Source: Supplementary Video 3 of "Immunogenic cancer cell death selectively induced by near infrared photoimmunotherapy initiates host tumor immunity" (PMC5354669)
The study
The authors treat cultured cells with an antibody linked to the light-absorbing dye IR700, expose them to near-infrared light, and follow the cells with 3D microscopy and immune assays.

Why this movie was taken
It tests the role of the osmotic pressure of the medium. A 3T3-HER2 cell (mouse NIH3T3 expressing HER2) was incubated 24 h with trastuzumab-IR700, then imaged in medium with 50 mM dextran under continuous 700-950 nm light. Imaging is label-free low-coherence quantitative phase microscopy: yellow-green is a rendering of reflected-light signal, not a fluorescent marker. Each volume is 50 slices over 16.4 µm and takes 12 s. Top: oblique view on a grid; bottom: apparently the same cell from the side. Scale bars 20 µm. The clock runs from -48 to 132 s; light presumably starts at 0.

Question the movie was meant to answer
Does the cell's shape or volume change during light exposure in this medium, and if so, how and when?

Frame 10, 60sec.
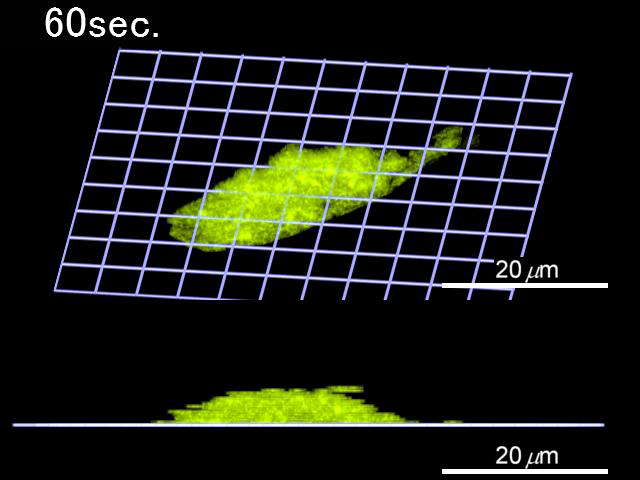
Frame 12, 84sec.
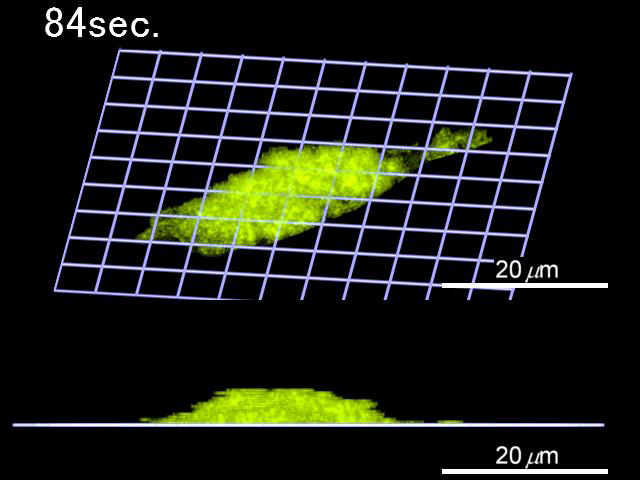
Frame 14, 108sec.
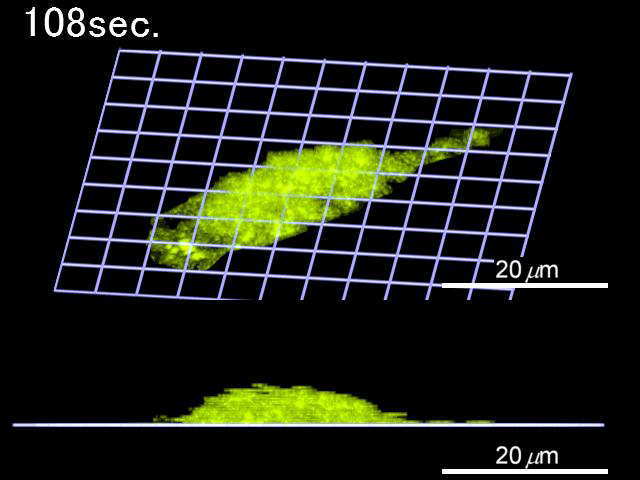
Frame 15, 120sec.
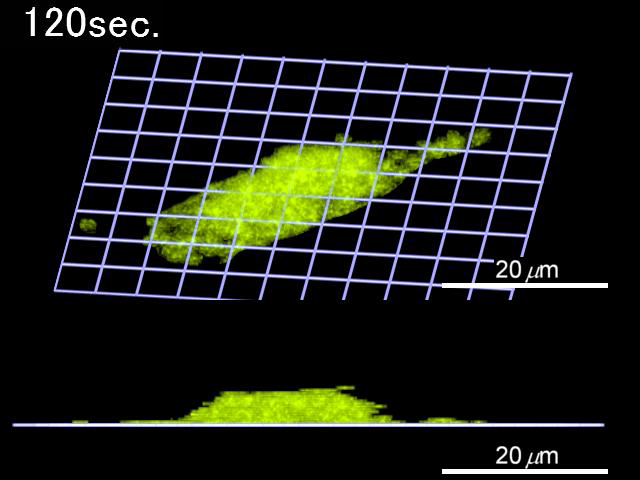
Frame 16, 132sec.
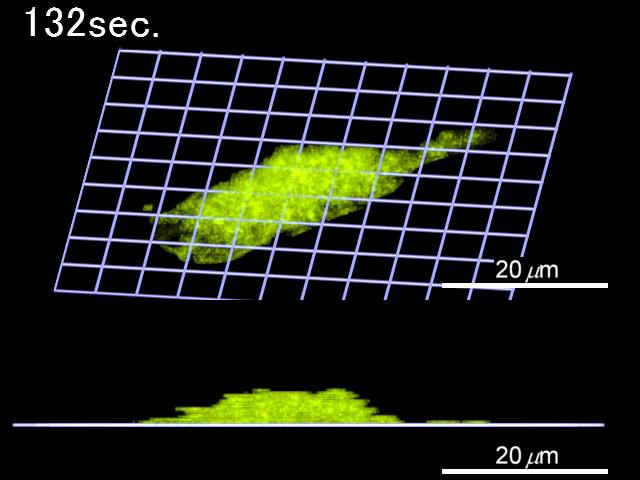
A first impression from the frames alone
The lower flank of the blunt end ends up outside its own pre-light outline, and its rim is detected before its interior. The frames show broken strands tracing an arc around a dark interior at 96 s. A sheet fills roughly that area at 108 s, and an edge there persists at 120 and 132 s. Against the grid, this edge lies about 1.5 to 3 µm beyond the lower edge seen from -48 to -24 s, when the margins reflected more strongly. That is hard to reconcile with the notes' main reading, an old lamella returning above the detection limit, because it should have been easiest to detect before the dimming. As inference, the cell may have made a new low protrusion late in the light exposure. It could be actin-driven spreading over several scans, or a shallow basal bleb that opened at the free edge and could not inflate because dextran removed the osmotic drive. The optically empty interior with a rim favours the bleb; the height, mostly under 1 µm, and the later filling-in favour a lamella. If it is a bleb, dextran would block inflation rather than the membrane or cortex injury itself.

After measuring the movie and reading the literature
Thin cell edge briefly reaches past its outline
In one light-exposed fibroblast kept in dextran, a very thin patch at one end twice appeared 2 to 4 micrometres beyond the earlier outline, the second time as a faint broken rim and then a sheet that shrank; it may be an ordinary thin cell edge coming in and out of view, and its cause is untested.

The tests that would show cause cannot be run: there is one dextran cell, no dextran cell without light or conjugate, and no membrane or actin label. What follows is about that one cell.

Seen. With the oblique view mapped onto its 5 µm grid, the lower flank of the blunt end lies outside every pre-light outline by 21.7, 13.6 and 10.5 µm² at 108, 120 and 132 s, up to about 3 µm away. In other frames after the imaging switch the value is about 1 µm² or less, except at 24 s. It survives a wide range of thresholds and a baseline of similarly rendered frames, and the body edge does not shift. At 96 s only faint strands lie outside an empty area that is 96% filled one scan later.

Limits. The rim comes from one faint frame in one of two episodes. At 24 s the same end had already extended outside by about 35 µm², fainter, and this was gone at 36 s. The later edge retreats on one side (9.2 to 7.4 µm at 225°) but advances on the other (5.7 to 7.4 µm at 300°). The side view does not show the 108 s sheet where I expected it, though its angle is uncertain. Between -24 and -12 s the margin dims while the core brightens, before clock zero, so the pre-light frames are a different imaging state and cannot exclude an older, fainter lamella.

A same-state control test went partly against the ordinary reading. The largest outside patch here is 15.3 and 10.8 µm²; in the unconjugated light control 0 of 10 frames exceed 2.4 µm², and in another treated cell before light 0 of 2 exceed 3.2 µm². Each is one cell, with different thresholds and medium.

Reading. A thin lamella or ruffle that protrudes and withdraws is still the best account (44%): fibroblast edges cycle on this timescale, and these cells have wide lamellas. An older lamella crossing the threshold is next (28%). A flat light-induced bleb is possible (20%): the nearest paper places blebs at the adherent edge within 0.84 µm of the slide, and 2 of 2 treated cells without dextran show hollow bulges. But here the patch fills and adds no volume. Artefact, 8%.

The source paper plots only total volume for this condition and says nothing of the margin in the passages read; its Video 3 still confirms the movie's identity. What remains new is a flat, transient edge patch in dextran, seen in one cell.

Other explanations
1. Pre-existing sub-threshold lamella crossing the display threshold, about 28%. For: margins are dim from -12 s on (band 72-110 against 172-180); the 24 s patch is faint and comes and goes in one scan; a thicker edge would be seen first. The first reader's objection is weak, since the -48 to -24 s frames are in another imaging state and not a more sensitive baseline; that the long-pass filter caused the switch is inference. Against: three successive frames, and a bright sheet at 108 s (inner mean 111).

2. Shallow basal bleb from light damage, kept flat by dextran, about 20%. For: rim with empty interior; hollow bulges in 2 of 2 treated no-dextran cells; published blebs at the adherent edge within 0.84 µm of the slide; no such patch in the unconjugated light control. Against: rim in one faint frame of one episode; the interior fills; no height or volume gain; a patch already at 24 s.

3. Imaging artefact (debris, z-registration, compression), about 8%. For: isolated blocks elsewhere; nothing in the matching side view at 108 s. Against: three successive bright frames, wide threshold range, stable body edge.

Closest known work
Nearest: PMC5732807 (opened). Same method and cell line; blebs after photoimmunotherapy arise at the free edge next to the adhesion, at most 0.84 µm above the slide. Differs: those blebs enlarge, fuse and rupture, and a search for 'dextran' and 'osmo' gave no passage. What is left as new is only a flat, non-inflating edge patch in dextran, in one cell.
- PMC5354669 (source, opened): dextran blocks swelling; no edge analysis.
- PMC4766498 (opened): fibroblast edge cycles of about 80 s persistence, no injury or dextran.
- PMC3914813 (opened): model of transient lamellipodia; cites edge cycles of 1-2 min.
- PMC4395349 (not opened, abstract): hyperosmotic cryoprotectants themselves cause membrane-cortex detachment and blebs, so a bleb in dextran need not come from light.

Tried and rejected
- First grid fit had the wrong column spacing; replaced in a check.
- Phase correlation gave zero shift but may follow the static grid; the body's lower edge was used instead.
- The mean signal on 96 s arc pixels and the noise estimate failed because the mask overlaps the body.
- First control comparison across the light switch was invalid; redone within one imaging state, where it went against the 'ordinary edge' reading.
- Side-view match failed to confirm the 108 s sheet.
- Searches for light-induced flat blebs or protrusions in dextran found no match.
- My first draft gave the 225° withdrawal as 0.8 µm; the measured value is 1.8 µm.

